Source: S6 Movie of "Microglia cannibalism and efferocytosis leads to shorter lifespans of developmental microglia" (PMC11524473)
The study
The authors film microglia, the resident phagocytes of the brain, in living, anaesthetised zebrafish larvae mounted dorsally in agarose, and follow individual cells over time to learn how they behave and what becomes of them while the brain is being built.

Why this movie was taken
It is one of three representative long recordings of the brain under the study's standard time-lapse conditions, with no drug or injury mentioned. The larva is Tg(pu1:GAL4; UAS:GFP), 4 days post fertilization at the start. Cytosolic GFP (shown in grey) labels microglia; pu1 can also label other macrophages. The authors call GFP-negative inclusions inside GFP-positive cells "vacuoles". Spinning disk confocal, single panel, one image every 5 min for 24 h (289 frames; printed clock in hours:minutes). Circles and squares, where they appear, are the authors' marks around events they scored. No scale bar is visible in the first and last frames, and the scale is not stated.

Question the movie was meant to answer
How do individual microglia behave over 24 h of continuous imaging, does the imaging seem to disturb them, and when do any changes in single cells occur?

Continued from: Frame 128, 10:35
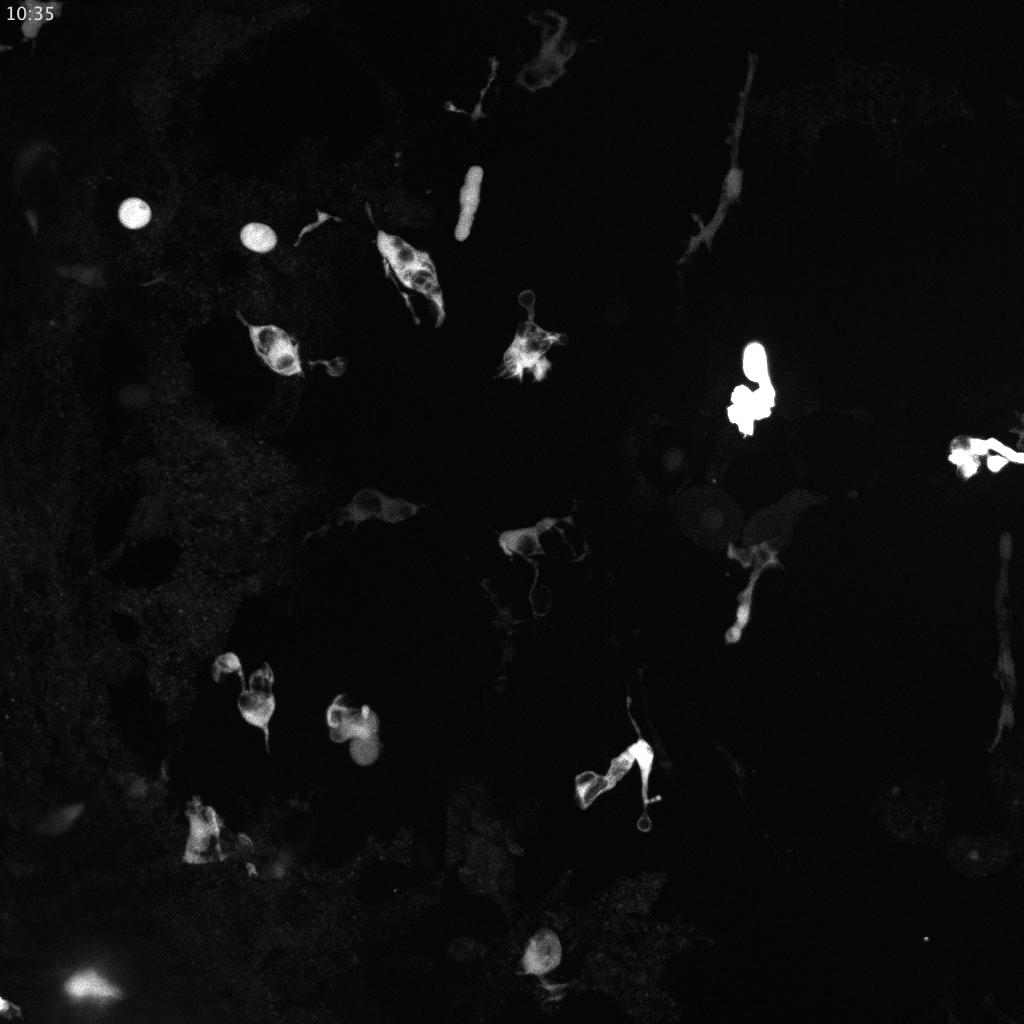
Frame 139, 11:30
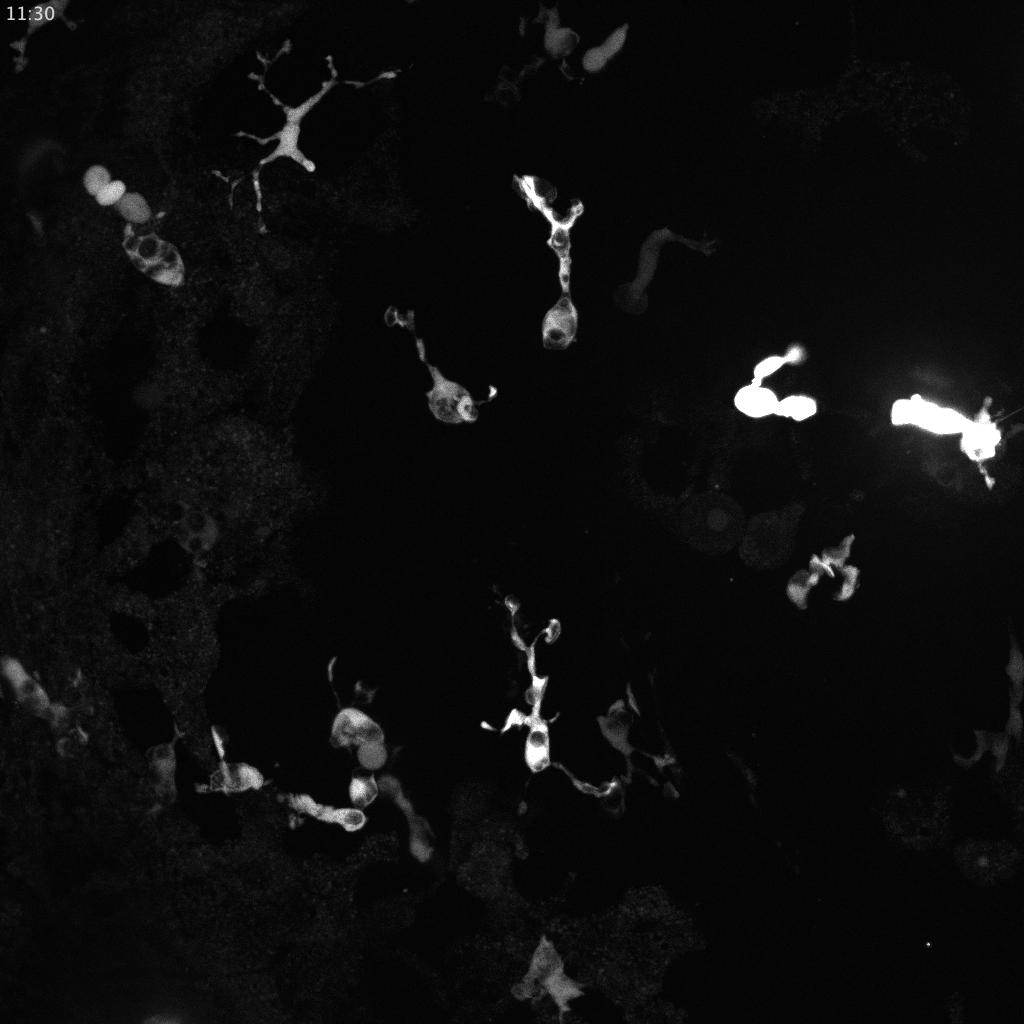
Microglia keep cycling between compact, vacuole-packed and elongated, probing shapes, with no new death mark or convincing death. The upper central microglia withdraws its stalk and packs several vacuoles into its soma by 10:45. It stays compact until 11:20, then is stretched out by 11:30, with vacuoles strung along the process and one in the soma. Strung vacuoles fit phagosomes carried along branches from tip to soma, though the direction of travel is unresolved.

Its neighbour, also full of vacuoles, crawls away toward the brain centre and then sends out a new process. A nearly vacuole-free cell spreads a broad arbor at the upper left, suggesting surveillance rather than digestion. The bright lower microglia extends a long branch one way, withdraws it and by 11:30 branches the opposite way, toward the old ghost.

A very bright amoeboid cell crosses the midline and passes against the upper central microglia at 11:20, without visible engulfment. The smooth oval cells line up in a chain, perhaps confined in a vessel, and are probably not microglia.

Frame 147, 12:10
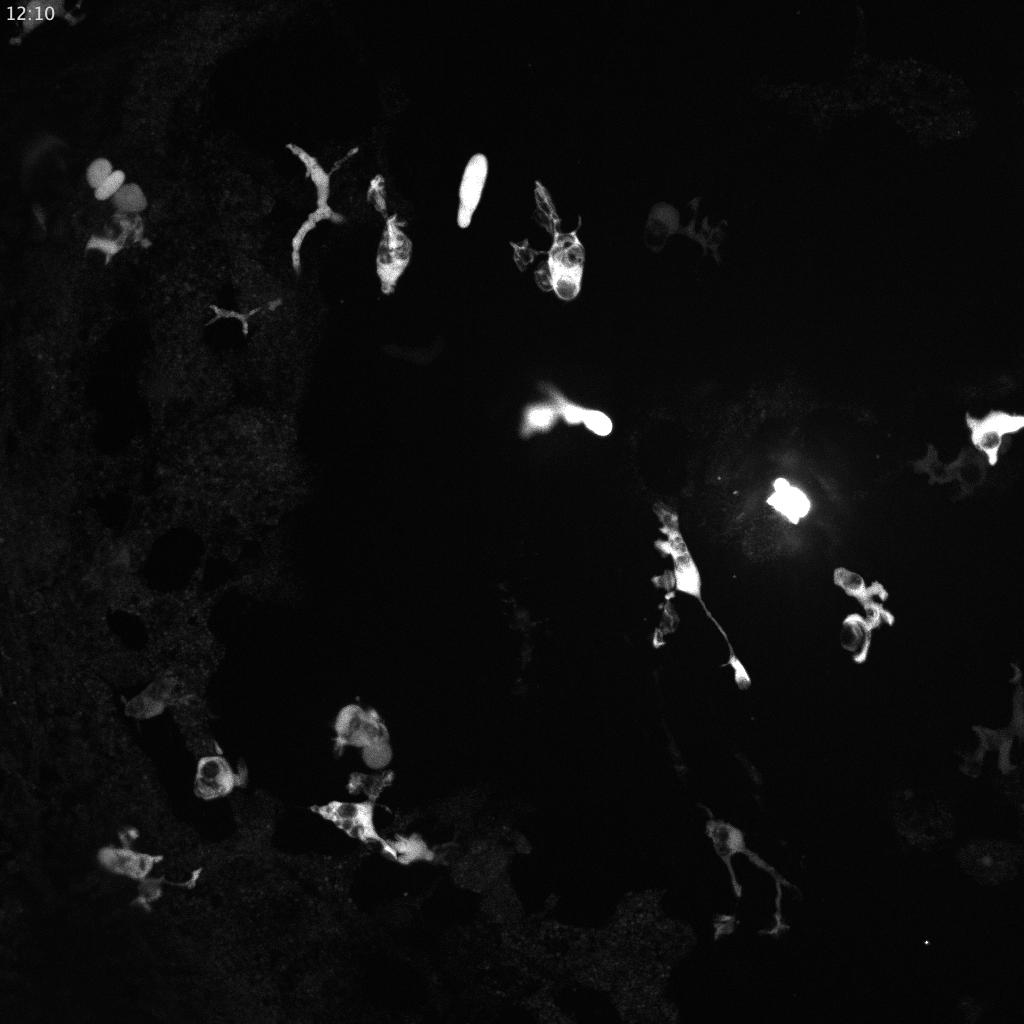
Microglia relocate by extending a process and then hauling the body along it, carrying their vacuoles with them. The bright lower microglia reshuffles its branches, by 11:55 reaches toward the brain interior with long, looped processes, then shifts its body the same way within about 15 minutes, keeping one slender, bulb-tipped process. The upper central microglia pulls its body up along its stalk by 11:50 and becomes packed with vacuoles. This qualifies my transport idea: vacuoles may gather because the body moves to them. Its vacuole-laden neighbour also follows its process, reversing its earlier drift.

The right-hand microglia ends with a large, round vacuole after reshaping its branches, and a lower-left cell withdraws a process and rounds around another; both fit phagosome formation or merging, but no cargo is seen entering. The broad surveyor simplifies its arbor as it moves.

A very bright amoeboid cell touches the migrating microglia at 12:05, then separates, so no engulfment is evident. No new death is marked.

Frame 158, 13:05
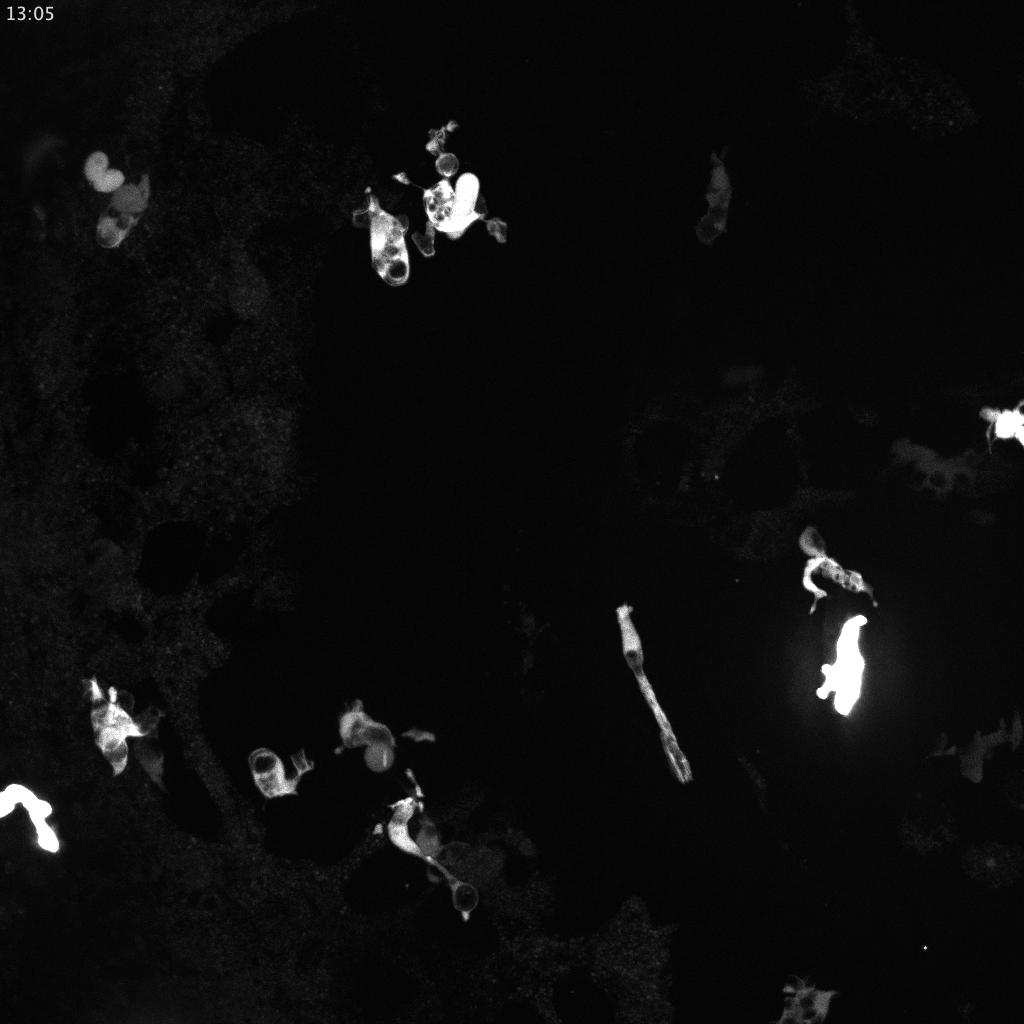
Migration here is not always relocation: the bright lower microglia patrols back and forth along one track. Between 12:10 and 12:20 it pulls its body down the bulb-tipped process, but by 12:40 its body is back up near the start, trailing a thin tail. It stretches out at 12:45, retracts upward by 12:55, and at 13:05 is a long rod with a vacuole. Reversals within 5–10 minutes suggest that protrusive and contractile activity switches between its two ends, perhaps along a fixed path in the tissue.

The upper central microglia moves to the very bright oval cell and by 12:45 surrounds or overlaps it, holding there with ring-tipped processes at 13:05. This could be inspection or attempted uptake, but the oval cell stays intact and bright, so engulfment is not shown.

The broad surveyor probably leaves over the upper edge, and the dim branched lower cell moves to the lower edge. Neither fades in place, and no death is marked.

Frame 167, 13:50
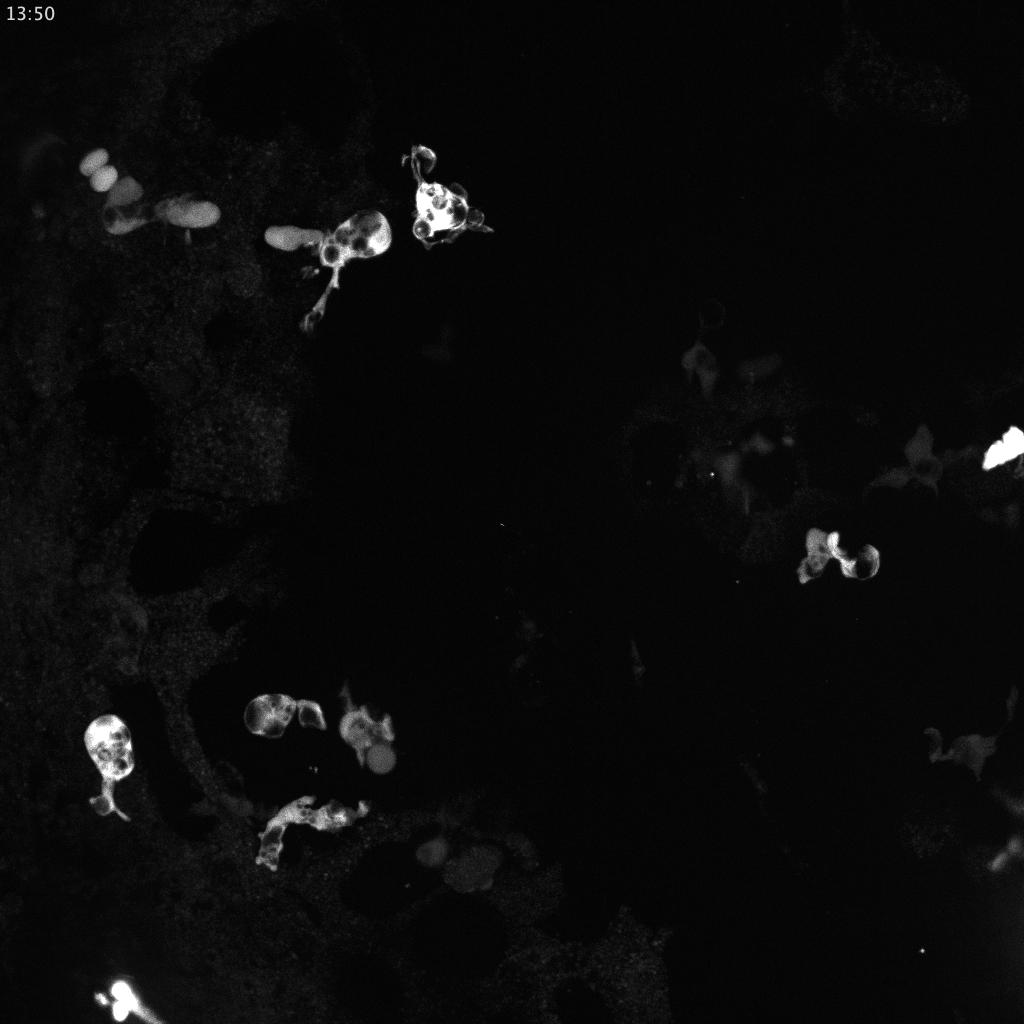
The bright lower microglia ends its patrol by migrating on toward the brain interior, and probably leaves the focal plane. It contracts by 13:10, sends a long, bulb-tipped process ahead by 13:40, and at 13:45 has pulled its body up along it, shedding a thin faint streak behind. At 13:50 no trace of the body remains where it lay, unlike the marked deaths, each of which left a ghost or fragments, and no circle marks it. Blurred GFP signal now lies just beyond where it was heading, so movement in depth is likelier than death, though the blurred cell's identity is not certain.

The upper central microglia separates from the very bright oval cell between 13:10 and 13:20. Its vacuoles remain dark, with no bright oval body inside, so contact followed by release is likelier than engulfment. Its neighbour becomes rounded and vacuole-packed, then extends a stalk by 13:50.

The right-hand microglia forms a large ring at a process tip, consistent with phagocytosis away from the soma. The lower-left cell likewise rounds up around many vacuoles, then resumes probing, so compaction again proves reversible.

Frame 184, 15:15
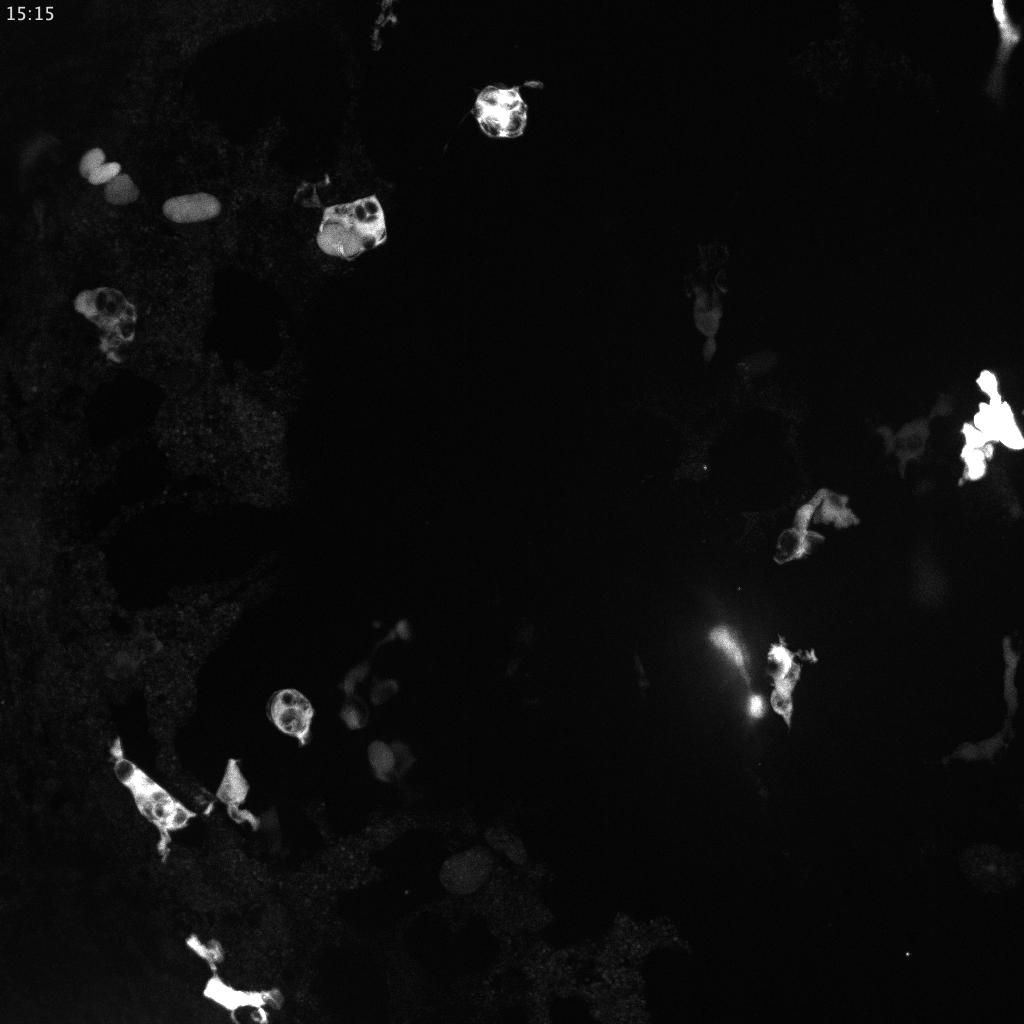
A vacuole-packed microglia of the upper pair wraps or overlies a GFP-positive oval cell without visibly digesting it. At 13:50 the oval body lies against it. By 14:05 it no longer stands apart, and from 14:20 to 15:15 a smooth, still-bright body sits at the edge of the microglia's outline beside dark vacuoles. Engulfment cannot be excluded, but the retained shape and GFP show no sign of digestion, and close overlap in depth would look the same.

The right-hand microglia migrates down into the territory the bright patrolling microglia left, trading ring-tipped processes for a stretched body by 14:45. The shed streak stays where it was, without visible uptake. Another microglia takes over its old position by 15:15, so survivors redistribute around gaps. Blurred GFP signal keeps moving and reshaping above the vacated track, as a live cell at another depth would, although the lost cell has not come back into focus.

A very bright amoeboid cell passes beside the right-hand microglia at 15:00, leaving it intact. The other upper microglia moves away and rounds up around its vacuoles, and the lower-left cell follows its extended process. No death is marked.

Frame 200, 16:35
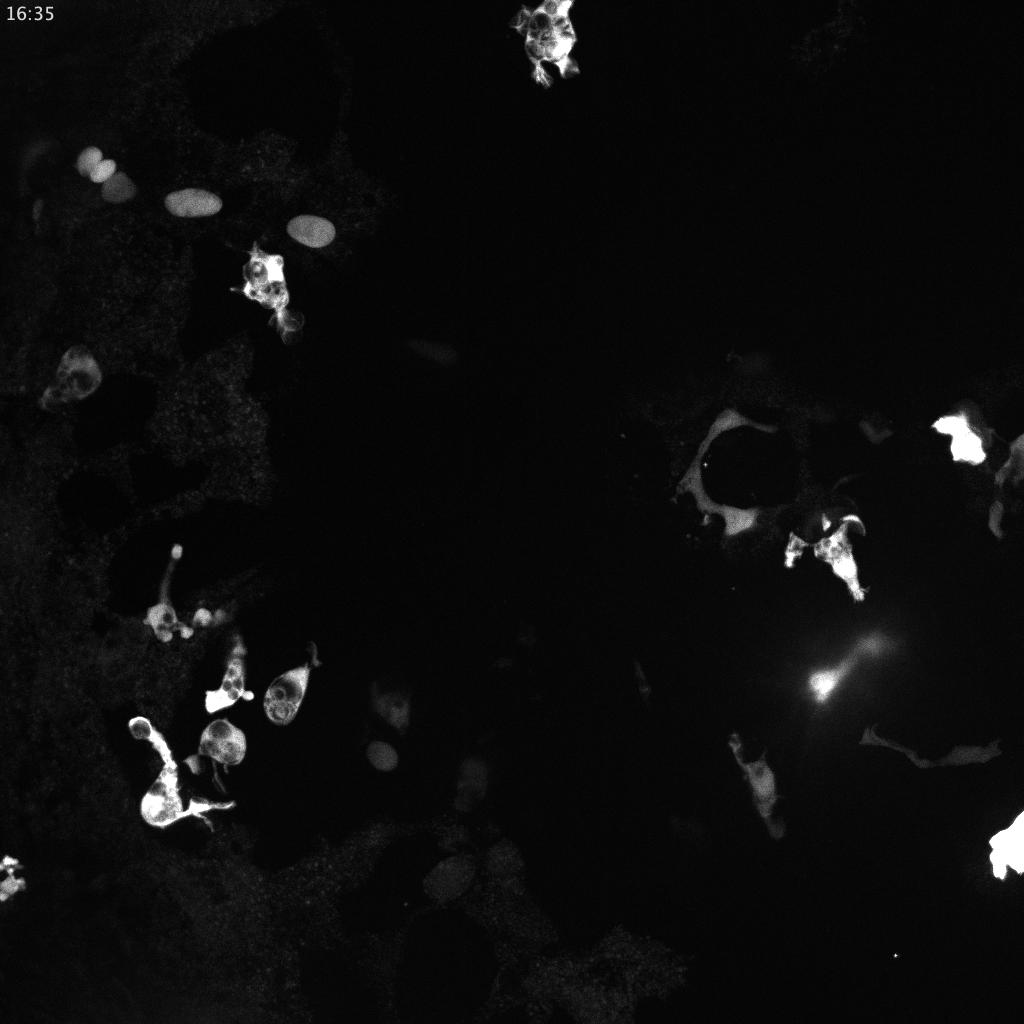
The upper microglia releases the oval cell rather than digesting it. The oval body emerges at the microglia's edge by 15:55, and by 16:35 it lies intact and smooth in the chain while the microglia crawls away. Enwrapping or overlap in depth therefore fits the encounter better than engulfment.

On the right, a vacuolated microglia holds a ring-shaped tip almost in place from 15:30 to 15:40 while its body moves past it; by 15:55 a large vacuole lies in the soma. The body may thus come to its phagosome as much as the reverse. It then extends cupped tips. A dim neighbour curves around a large dark gap, probably an existing tissue structure, since it far exceeds a phagosome.

At the lower left, incoming and resident vacuole-laden microglia gather into a cluster, perhaps drawn by local debris. The blurred bright signal keeps moving and reshaping, suggesting a live out-of-focus cell rather than leaked GFP. No new death is marked.

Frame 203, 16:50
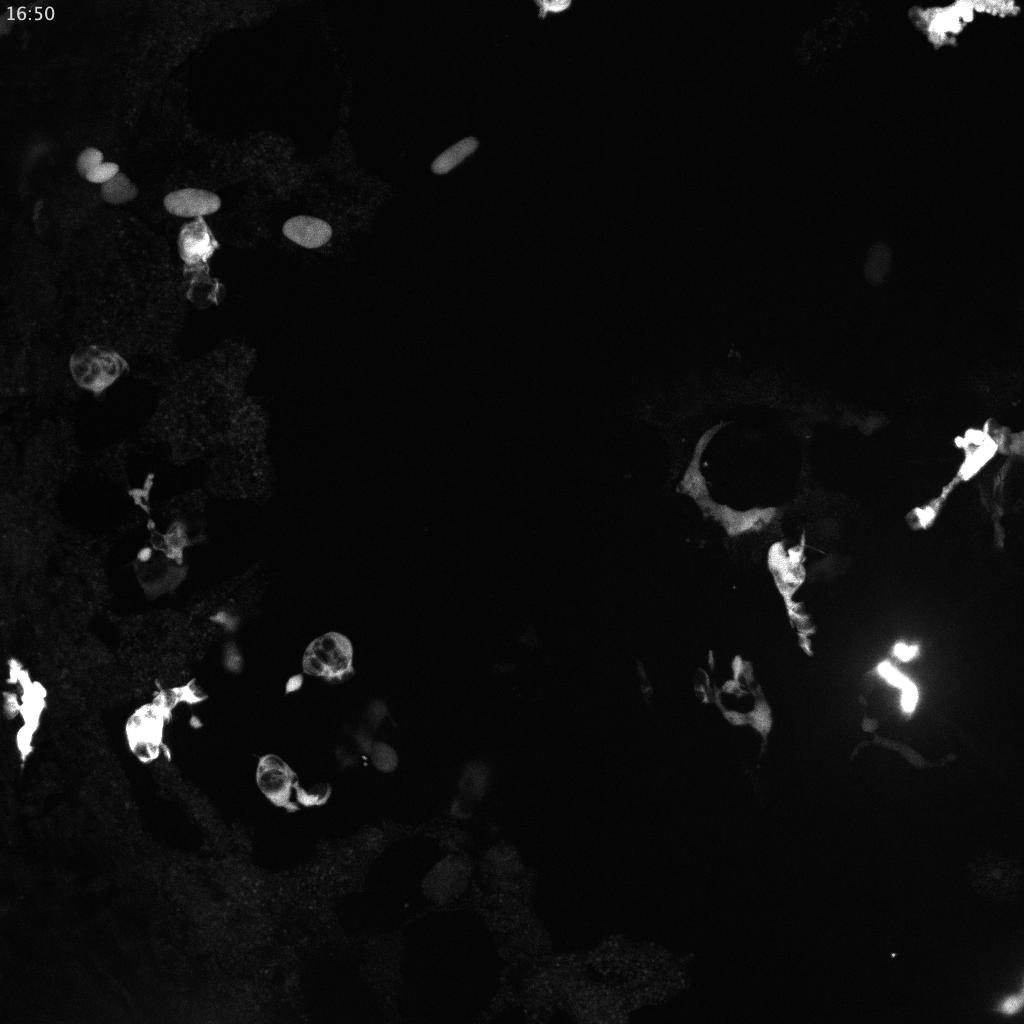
A dim microglia on the right appears to assemble a phagocytic cup from its processes. It extends a process upward by 16:40, adds a second branch by 16:45, and by 16:50 its curled branches ring a GFP-negative gap. Closure and engulfment are not yet shown. The brighter vacuolated neighbour forms a hooked tip at 16:45 but holds only a ragged process by 16:50, so cups can be transient probes.

The blurred bright signal sharpens into an intact, lobed cell, confirming a live cell moving in depth; whether it is the microglia lost at 13:50 remains uncertain.

The lower-left cluster disperses, arguing against a lasting common target. Its small bright member disappears by 16:45, leaving faint patches; focus change, overlap or death remain possible. A smooth cell appears and lengthens beside the oval chain, consistent with passage through a vessel, while the upper-left microglia reaches another oval cell without visible engulfment. No death is marked.

